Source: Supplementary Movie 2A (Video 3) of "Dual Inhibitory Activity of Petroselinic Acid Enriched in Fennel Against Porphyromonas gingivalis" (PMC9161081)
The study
The authors test what an n-hexane extract of fennel seeds (HEF), and a compound isolated from it, do to the oral bacterium P. gingivalis.

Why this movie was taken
To follow the surfaces of living cells at nanometre scale over time. Wild-type strain ATCC 33277 cells in PBS were immobilised on a glass slide and given HEF at 46 µg/mL through a needle, spreading by natural diffusion; 1% DMSO control movies are separate. High-speed atomic force microscopy (BIXAM), with no stain or fluorescent marker; grey level in such images usually follows height, though the paper does not define it. Single panel, 3,000 × 2,250 nm (about 9.4 nm per pixel). One image every 10 s (0.1 fps), played at 60 times real speed; 176 frames. No clock is printed, and the moment of HEF addition relative to the first frame is not stated.

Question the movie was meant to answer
Does the shape or surface of the bacteria change over time after HEF is given, and if so how?

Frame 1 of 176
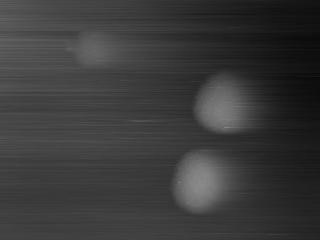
Porphyromonas gingivalis is a Gram-negative, anaerobic coccobacillus. Its envelope has an inner membrane, a thin peptidoglycan wall and an outer membrane carrying lipopolysaccharide, gingipain proteases and fimbriae. In an intact cell, turgor presses the inner membrane against the wall, and the wall and outer membrane bear the load together, giving a firm, convex body. The outer membrane also sheds vesicles, as known from other work. The experiment asks whether the fennel extract disturbs this envelope. Its nonpolar compounds could plausibly partition into the membranes, causing bulging, blebbing, leakage or collapse, but none of that can be assumed here.

At this point two cells sit on the glass as separate, rounded domes, each roughly 0.5 to 0.6 µm across, with smooth, continuous outlines and only fine surface grain. Both look turgid, with no obvious pit, tear or large bleb. Their soft extension on one side is probably the scanning tip losing contact on the downhill slope, not cell material. A third, smaller and apparently lower body lies apart from them; it could be a small or flattened cell or cell-derived material. Intact shape does not prove viability, and because the time of HEF addition is unknown, this frame is a starting reference rather than a certain untreated state.

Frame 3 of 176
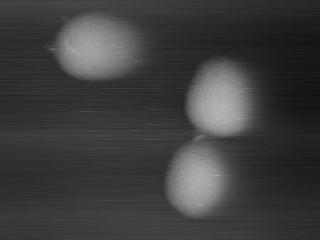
The three *P. gingivalis* cells probably did not change size in these 20 s; the tip is now following more of each one, since all of them widen together as the background levels out. Growth cannot explain this, because the species takes hours to divide and PBS offers no nutrients. Osmotic swelling is not strictly excluded but is unlikely to account for so large and sudden a gain in the third body. That body is a full-sized, turgid coccobacillus, about 0.8 by 0.6 µm, so the earlier suggestion of a small cell or debris was wrong.

Better tracking also reveals envelope detail. The third cell carries a tiny projection at one pole, faintly present from the start, with a slight surface ridge beside it. A particle roughly 100 nm long lies between the other two cells. These could be vesicles, blebs or fimbrial material, and need not reflect HEF. The envelopes otherwise remain smooth and convex, with no collapse.

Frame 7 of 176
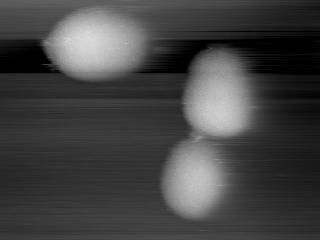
All three *P. gingivalis* cells keep firm, convex envelopes over these 40 s, with no collapse, pit or rupture. The isolated cell now measures nearly 1 µm long, and the upper cell of the close pair has also lengthened, but their outlines advance mainly on the same two sides while the opposite edges stay put. Swelling driven by turgor should not share a direction across differently oriented cells, so the tip is probably still reaching further down their flanks. The pair cell's new shoulder lies at the edge of a height-offset band, so it is not evidence of a septum or bulge.

The most consistent local change is at the isolated cell's pole. Its projection goes from a faint spike to the point of a tapered pole over successive scans. The envelope may be drawing out there, or the scan may now resolve an existing attachment. Material between the paired cells persists and looks more clumped, perhaps vesicles or fimbriae. Neither can yet be assigned to HEF.

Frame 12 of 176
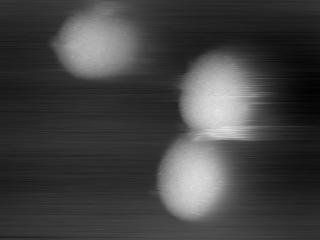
The upper cell of the close pair now shows the first localized change: the tip can no longer trace a stable surface at its pole facing the neighbour. That margin was clean until about 20 s ago. Raised streaks then appeared there, spread up the same flank one scan later, and now persist as a ragged band at the pole. Loose envelope material, such as fimbriae, vesicles or a soft bleb, may be being dragged by the tip. Because the streaks follow the scan direction, poor tip tracking on a steep edge could also produce them, so neither membrane damage nor an HEF effect is established.

The cell bodies remain convex and unbroken, and the upper cell's former shoulder is gone, confirming it was an offset artefact. The isolated cell keeps its polar projection. Its apparent shortening occurs mostly in the last scan, with blurring, so lost tip contact is likelier than turgor loss; the fuzzy material along its upper flank needs following.

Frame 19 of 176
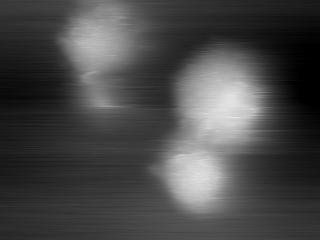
The envelope of the isolated *P. gingivalis* cell, or loose material attached to it, may now be extending outward. Faint arcs first lay just beyond its lower flank for about 50 s; then, within 20 s, a tapered tail formed and became a soft lobe reaching roughly 0.3 µm from the body, while the cell's smooth margin turned knobbly. Outer-membrane blebs, leaking contents or tip-dragged fimbriae could each do this within seconds; growth could not.

Similar arcs appeared beyond the same side of the lower paired cell, so the ragged band noted earlier on the upper cell is probably not a change unique to that cell. A contaminated or double tip would repeat such features, and the general blurring fits. It explains less easily why the cells diverge: the upper paired cell looks broader, while its neighbour looks smaller with a new pointed side projection. Envelope weakening is plausible, but neither rupture nor an HEF effect is established; the lobe's persistence is the test.

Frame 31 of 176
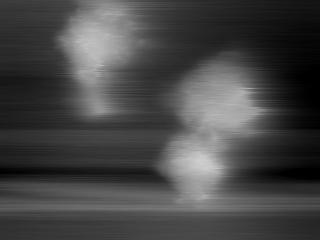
The *P. gingivalis* surfaces turn from smooth to lumpy over these two minutes, which suggests blebbing or loosening of the outer membrane. Small knobs stand around the isolated cell's margin, and the relief on the upper paired cell's crown roughly doubles. Poor tracking could roughen an image, but blurring alone would smooth it. In other work with this instrument, curry-leaf extract covered this species with blebs within 7 min (PMC8538566).

The upper paired cell also probably lost height within about 20 s early in this interval: its signal drops and stays low while the other two hold their level. Partial leakage fits, but so does the cell tilting or settling; no tear is visible.

The isolated cell's lobe passes the persistence test, remaining attached for two minutes as a stalk roughly 0.4 µm long. The lower paired cell shows no matching lobe, which weakens the double-tip explanation. Lumpy material now bridges the pair. The lower cell's sudden narrowing coincides with a height-offset band, so it is not yet evidence of collapse. HEF's role remains unproven.

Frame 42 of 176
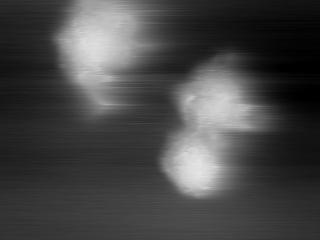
The upper paired *P. gingivalis* cell, already rough, now loses its rounded outline. It stayed a broad, dim mound for over a minute. Then, in a single 10 s scan, its outline drew in by about a fifth in area, its margin facing the isolated cell sharpened and gained a small raised ridge, and a lobe came to jut from the opposite flank, where streaks had been. An envelope slackening over a partly deflated cell could fold and bulge like this, as could loose surface material rearranging. However, the lower cell's outline drew in by about a seventh in the same scan, and its edges sharpened too. A tip becoming narrower or cleaner would trim both cells at once, so much of the apparent shrinkage is probably not lost volume.

The upper cell's signal also rises, though all the cells brighten, so the earlier inference of lasting height or turgor loss is weakened. The lower cell's narrowing in the offset band has gone: it is again a firm dome, still bridged to its neighbour. The isolated cell keeps its stalk, now with a broader base merging into the body, which favours attached envelope material over free debris. No rupture is visible, and a link to HEF remains unproven.

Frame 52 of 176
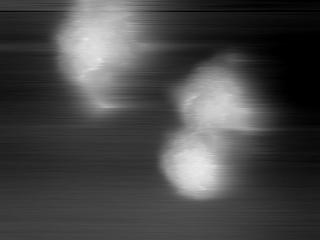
The isolated *P. gingivalis* cell is reorganising its surface where the body meets the stalk, probably as loose outer membrane or attached material bunches into a fold. Unstable streaks and a patch there give way to an oblique ridge, roughly 0.25 µm long, that appears about 70 s into the interval, sharpens one scan later and persists. It crosses the scan lines, so poor tracking alone is unlikely. The stalk's point stays in place apart from a few blurred scans, which suggests it is anchored to the glass, while the area between it and the ridge fills in as a lower shelf. A septum could not form this fast. Tip-pushed fimbriae remain possible, and no pore or tear is visible.

The upper paired cell's side lobe varies in sharpness but keeps the same reach, so it is a lasting feature there; its small ridge also persists. The lower cell stays firm and bridged to it. The cells thus change locally without general collapse, and HEF's role remains unproven.

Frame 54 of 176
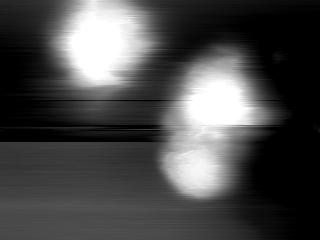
The lower paired *P. gingivalis* cell is the one whose surface probably changed. An oblique ridge about 0.2 µm long appears on its side facing the neighbour and persists in the next scan, with a lower shelf between it and the upper cell. Outer membrane or fimbrial material linking the pair may be bunching against the cell body, which otherwise stays firm and domed. This ridge resembles those on the other two cells in form and slant, however, so the tip's shape could be imprinting a common feature on all three.

The sudden brightening of the isolated and upper cells is not swelling: it ends abruptly along scan lines, where the background also jumps, so a height offset is likely. That saturation hides their ridges, and the isolated cell's stalk fades into the darkened band, so its loss cannot be inferred. The upper cell's side lobe is still present, and its reach cannot be judged against the blackened background. No rupture or HEF effect is established.

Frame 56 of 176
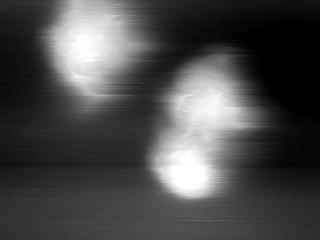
The *P. gingivalis* cells show no clear new change in body shape over these 20 s, and their surface folds outlast the disturbed scan. With the height offset gone, the upper paired cell again shows its curved ridge, now with a second short raised segment across its crown in both scans. This could be loose outer membrane or fimbrial material wrinkling over a body that still holds its bulk, though the second segment may simply have been hidden by saturation.

The isolated cell keeps its ridge. Its stalk returns with the bright end about 75 nm nearer the body than before the disturbed scan, while a faint tail still reaches the old limit. The stalk therefore had not detached; either its outer part was pushed flat or the tip is now passing over it. The lower cell's ridge also survives, despite brightening that probably reflects another height shift. The pair stays bridged, and all three cells move together, which indicates drift rather than motility. The upper cell's side lobe persists, but its straight lower edge follows the scan lines, so its true shape is uncertain. No rupture or HEF effect is established.

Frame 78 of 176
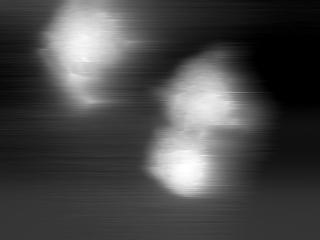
The isolated *P. gingivalis* cell's stalk regains its earlier reach rather than drawing out to a new one. Its bright end moves 50 to 60 nm outward over the first 80 to 100 s, then holds. It stops within about 10 nm of where it stood before the disturbed scan, measured against the other cells, while the surface fold stays in place. Soft outer membrane or attached material that had been pushed aside could spring back this way, but recovering tip contact would give the same result. The shelf between fold and tip narrows into a tapered neck. No break or released contents are visible.

The lower paired cell's flank sharpens from rounded to pointed late in the interval, but its two neighbours gain weaker points on the same side, so a shared tip effect is likely. The upper cell's side lobe becomes fainter and rounder and its ridges become hard to trace, while its reach hardly changes; poorer resolution may contribute. All three bodies keep their bulk, and the pair remains bridged. HEF's role remains unproven.

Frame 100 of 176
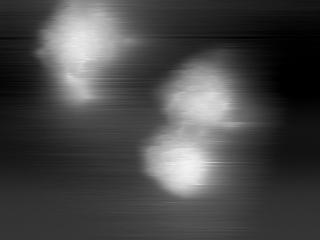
The isolated *P. gingivalis* cell's stalk holds its reach for over a minute and then shortens abruptly: between two consecutive scans its drawn-out point becomes blunt and 65 to 75 nm shorter, and it stays that way while the surface fold and the other cells remain in place. Soft envelope material slipping from its hold on the glass could recoil this fast. The change follows directly on a scan torn by height jumps, however, as did the stalk's earlier shortening, so a knock from the tip or altered tip contact is at least as likely as a spontaneous release.

The lower paired cell's pointed flank broadens late in the interval into a blunt shoulder nearer its neighbour. The isolated cell keeps its side point while the upper cell's fades, so a shared tip shape alone no longer explains them well. Attached material may be shifting there. The upper cell's side lobe looks thinner, a streak with a faint rim, but its outer limit hardly moves.

All three bodies keep their bulk and the pair remains bridged. Slight dimming is not limited to one cell, so it does not show deflation, and HEF's role remains unproven.

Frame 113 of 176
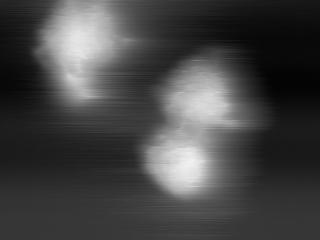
The three *P. gingivalis* cells hold a steady state over these 130 s: none collapses, ruptures or clearly loses bulk, so their envelopes still support the cell bodies. The upper paired cell's side lobe is again a broad, low extension within about 20 s and stays recognisable with the same reach, though its sharpness varies between scans. A feature that fades and returns in the same place was probably traced less well for a while rather than moved. A soft, low bleb or attached material remains possible.

The isolated cell's stalk stays short and its surface fold stays in place, so the shortening has neither reversed nor progressed. The lower cell keeps its blunt shoulder and its bridge to the neighbour. Its flank below the shoulder looks slightly smoother, perhaps as loose surface material settles, but the change is close to scan-to-scan variation. The surfaces remain rough, but any HEF effect on these envelopes has not produced visible progressive damage here.

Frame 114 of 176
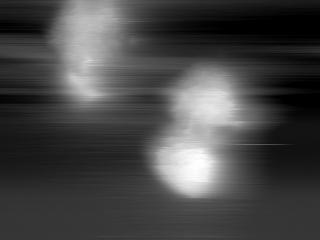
The *P. gingivalis* cells probably keep their bulk through this 10 s step, although the isolated cell looks less firm. Its body dims and its flank opposite the pair draws inward, while its side point almost disappears. Sudden leakage from a weakened envelope could lower a cell this quickly. However, the crown of the upper paired cell also fades and flattens across overlapping scan lines, where the background breaks into bands, so disturbed tip tracking is the likelier cause. Persistent narrowing in steadier scans would favour real deflation.

The isolated cell's surface fold and short stalk survive, as does the pair's bridge, so none of this attached material has visibly broken free. The pair shifts together by about 80 nm, and the isolated cell's stalk moves the same way. This points to movement of the slide or scanner, since this species is non-motile. The lower cell brightens but keeps its outline, giving no evidence of swelling. No rupture is visible, and the disturbance cannot be used to time HEF addition.

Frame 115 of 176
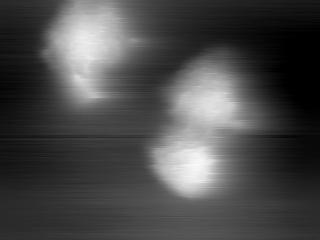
The isolated *P. gingivalis* cell did not deflate: within 10 s its body returns to full breadth and brightness, and the side point on its flank away from the pair reappears. A cell that had leaked through a torn envelope would be unlikely to refill and rebuild the same surface feature so quickly in PBS. The upper paired cell recovers its tall, tapered crown in the same scan, so the previous narrowing and flattening were almost certainly lost tip tracking, and the leakage idea can be dropped.

The isolated cell's surface fold and short stalk, the upper cell's side lobe and the bridge between the pair all remain after the disturbance, so this material is firmly attached rather than loosely resting debris. The pair keeps its new position, consistent with a lasting shift of the slide or scanner. The lower cell dims slightly with its outline unchanged, which is no sign of volume loss. No HEF-related damage is visible in this step.

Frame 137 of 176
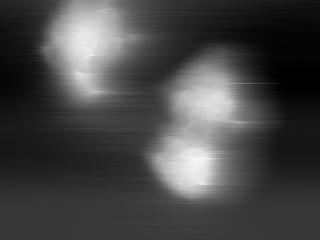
The three *P. gingivalis* cells stay load-bearing over these 220 s: none collapses, splits or loses bulk. The isolated cell's body, fold and short stalk shift together by roughly 30 to 40 nm away from the pair, so the stalk and fold keep their places on the cell. The cell may be slipping slightly on the glass, or the scan may be stretching; the species is non-motile. The pair's bridge holds.

The slow surface change is on the lower paired cell. Its blunt shoulder becomes a single point over roughly the first two minutes and stays that way, perhaps as loose outer membrane or fimbrial material near the bridge rearranges. The isolated cell's side point sharpens too, so changing tip contact may contribute. A short raised ridge, about 0.1 µm, recurs low on the lower cell's far flank, where similar marks came and went before, consistent with a small wrinkle or attached vesicle. A mark above the isolated cell's fold appears only at the end and needs confirmation.

The upper cell's side lobe gains a broader, faint rim, but a matching skirt spreads beside the lower cell. Slow tip descent explains this better than leaked contents. No HEF-related rupture is visible.

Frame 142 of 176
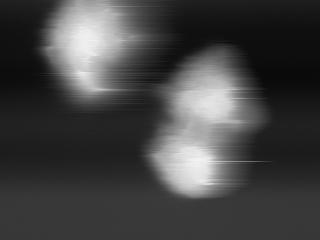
The *P. gingivalis* cells keep their bulk over these 50 s, and the surrounding surface becomes clearer without a detectable new injury. The haze between the isolated cell and the pair fades, while the skirt beside the lower cell draws in and the upper cell's side lobe gains a firmer, rounded edge, mostly in the last 20 s. Better tip tracking explains these shared changes more simply than leaked contents clearing. The lobe itself remains, so it is probably a low bleb or attached material.

The isolated cell's fold and stalk hold their places. The mark above its fold recurs with variable strength, supporting a real notch or small wrinkle there; the lower cell's far-flank ridge also persists. The upper cell shows a faint point toward the isolated cell by the last scan, nearly level with the stalk. A fimbrial or membrane tether is possible, but streaks run along the same lines, so it needs to persist. No HEF-related rupture is visible.

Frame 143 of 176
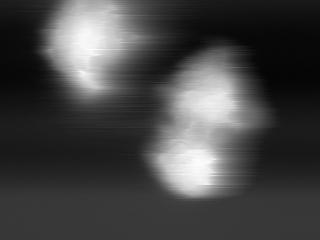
The *P. gingivalis* cells show no convincing structural change over these 10 s; their envelopes still hold three full, convex bodies. The upper paired cell's side lobe loses the firm, rounded rim it had just gained and becomes a soft wedge, while the faint skirt beside the lower cell spreads again and the isolated cell blurs on the same side. A bleb swelling on one cell would not soften its neighbours too, so slower tip descent is likelier, and the lobe's rounded rim should not be read as its true shape.

The isolated cell keeps its fold, its short stalk and the notch above the fold, although the bright line running from the stalk toward the pair is gone. The upper cell's point facing it remains only as a faint haze, which weakens the tether idea without excluding a fimbria. The lower cell brightens with almost the same outline, so swelling is not indicated. The bridge persists, and no HEF-related rupture is visible.

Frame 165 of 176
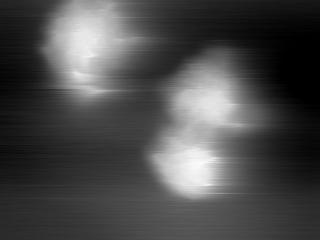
The *P. gingivalis* cells stay load-bearing over these 220 s: none collapses, splits or leaks, so any weakening of the envelope by HEF has not become visible failure. All three dim a little while the background lightens, which points to reduced height contrast rather than shared turgor loss.

The isolated cell's fold persists, and the notch above it recurs throughout, so it is probably a real wrinkle or attached particle. Its stalk again ends in a bright line toward the pair, but the line follows the scan direction and does not establish a tether. The dark break between fold and stalk in the latest scan also runs along scan lines, so detachment is not shown.

The upper cell's lobe keeps a raised lower edge within a soft, faint flank, consistent with attached envelope material. The skirt beside the lower cell is gone within 40 s and does not return, supporting a tracking artefact rather than leaked contents. The bridge remains.

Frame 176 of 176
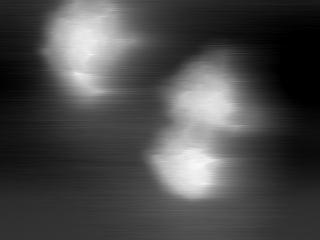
The three *P. gingivalis* cells end the movie with full bodies but rough surfaces. Over these last 110 s none collapses, splits or visibly leaks, so wall and outer membrane still support them. The dark break between the isolated cell's fold and stalk closes within 20 s and does not return, confirming a scan-line gap rather than detachment. The bright line beyond the stalk shortens and varies, giving no support for a tether to the pair. The notch, the upper cell's soft lobe and the bridge persist. The lower cell's small point on the lobe's side varies between scans and resembles one on the isolated cell, so tip contact probably contributes.

Across about 29 minutes, the clearest candidates for envelope change are the early, lasting roughening of all three cells and the isolated cell's stalk and fold, probably blebbed outer membrane or attached fimbrial material. In the study's DMSO movies, matched here by file order, cells stay smooth for 20 to 31 min, so an HEF effect on the surface is likely. HEF could also permeabilise membranes or kill cells without changing their shape. Without the addition time, cause is not proved.

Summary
*Porphyromonas gingivalis* cells keep their form through turgor acting against a peptidoglycan wall and a load-bearing outer membrane. At the start, two cells were smooth, separate domes and a third was poorly traced. Most lasting change came early. By about 3 min the isolated cell carried a soft lobe, and by 5 min this was a stalk roughly 0.4 µm long. Between about 3 and 6 min all three surfaces turned from smooth to lumpy, and material bridged the other two cells. The upper paired cell gained a side lobe near 6.5 min, in a scan where both paired cells' outlines also drew in, so a tip change contributed. A fold formed at the base of the isolated cell's stalk by 8.5 min. The stalk's end shortened twice, near 9 min (then recovered) and near 14.5 min (then stayed short), each time around a disturbed scan. From then to 29 min the main features persisted, with small shifts at the lower cell's flank. A brief narrowing at 18 min 50 s reversed within 10 s, so it was lost tip tracking. Soft outer membrane or fimbrial material probably rearranged around bodies that kept their bulk.

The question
The movie answers this largely. The recorded surfaces change: smooth outlines (frames 1 to 12) give way to lumpy surfaces, a stalk and an intercellular bridge (frame 31), then a fold, side lobe and uneven flanks that largely persist (frames 78, 115 and 176). No cell visibly collapses, ruptures or steadily shrinks, and frames 114 to 115 argue against sudden deflation. In two DMSO movies, matched by file order, cells stay smooth for 20 and 31 min, whereas a second HEF field also roughens, with knobs appearing from about 4 min. Extract-treated cells of this species bleb similarly with curry leaf (PMC8538566). HEF is therefore the likely cause of the roughening. Details remain uncertain: similar points and ridges on all three cells suggest that tip shape contributes, the addition time is unknown, and intact shape does not show viability.

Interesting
1. The isolated cell's stalk lost about 75 nm of reach around one disturbed scan, regained it within two minutes, and lost 65 to 75 nm again straight after another, while its fold stayed in place. This could be an elastic membrane extension or fimbrial material knocked by the tip, or only altered tip contact. Persistence of the stalk is fairly certain, identity is not. Membrane dye with correlated AFM, fimbria-deficient mutants and varied tip force would test this.

2. Material filled most of the gap between the paired cells by 3 to 5 min and remained. It could be fimbriae, vesicles or joined outer membrane, perhaps an early step in aggregation. Confidence is moderate, because a changed tip could broaden both cells. Rescanning with a fresh tip at another angle, then electron microscopy and fimbrial immunolabelling, would help.

3. The surface roughened early while the bodies kept their bulk. HEF might loosen or bleb the outer membrane without breaking the wall. Scanning alone is a weak explanation, since scanned control cells stayed smooth, although a fouled tip could exaggerate the change. Confidence is moderate, with only two fields per condition. Timed addition, unscanned treated cells in the electron microscope, stiffness mapping, and propidium iodide with viable counts would separate these.

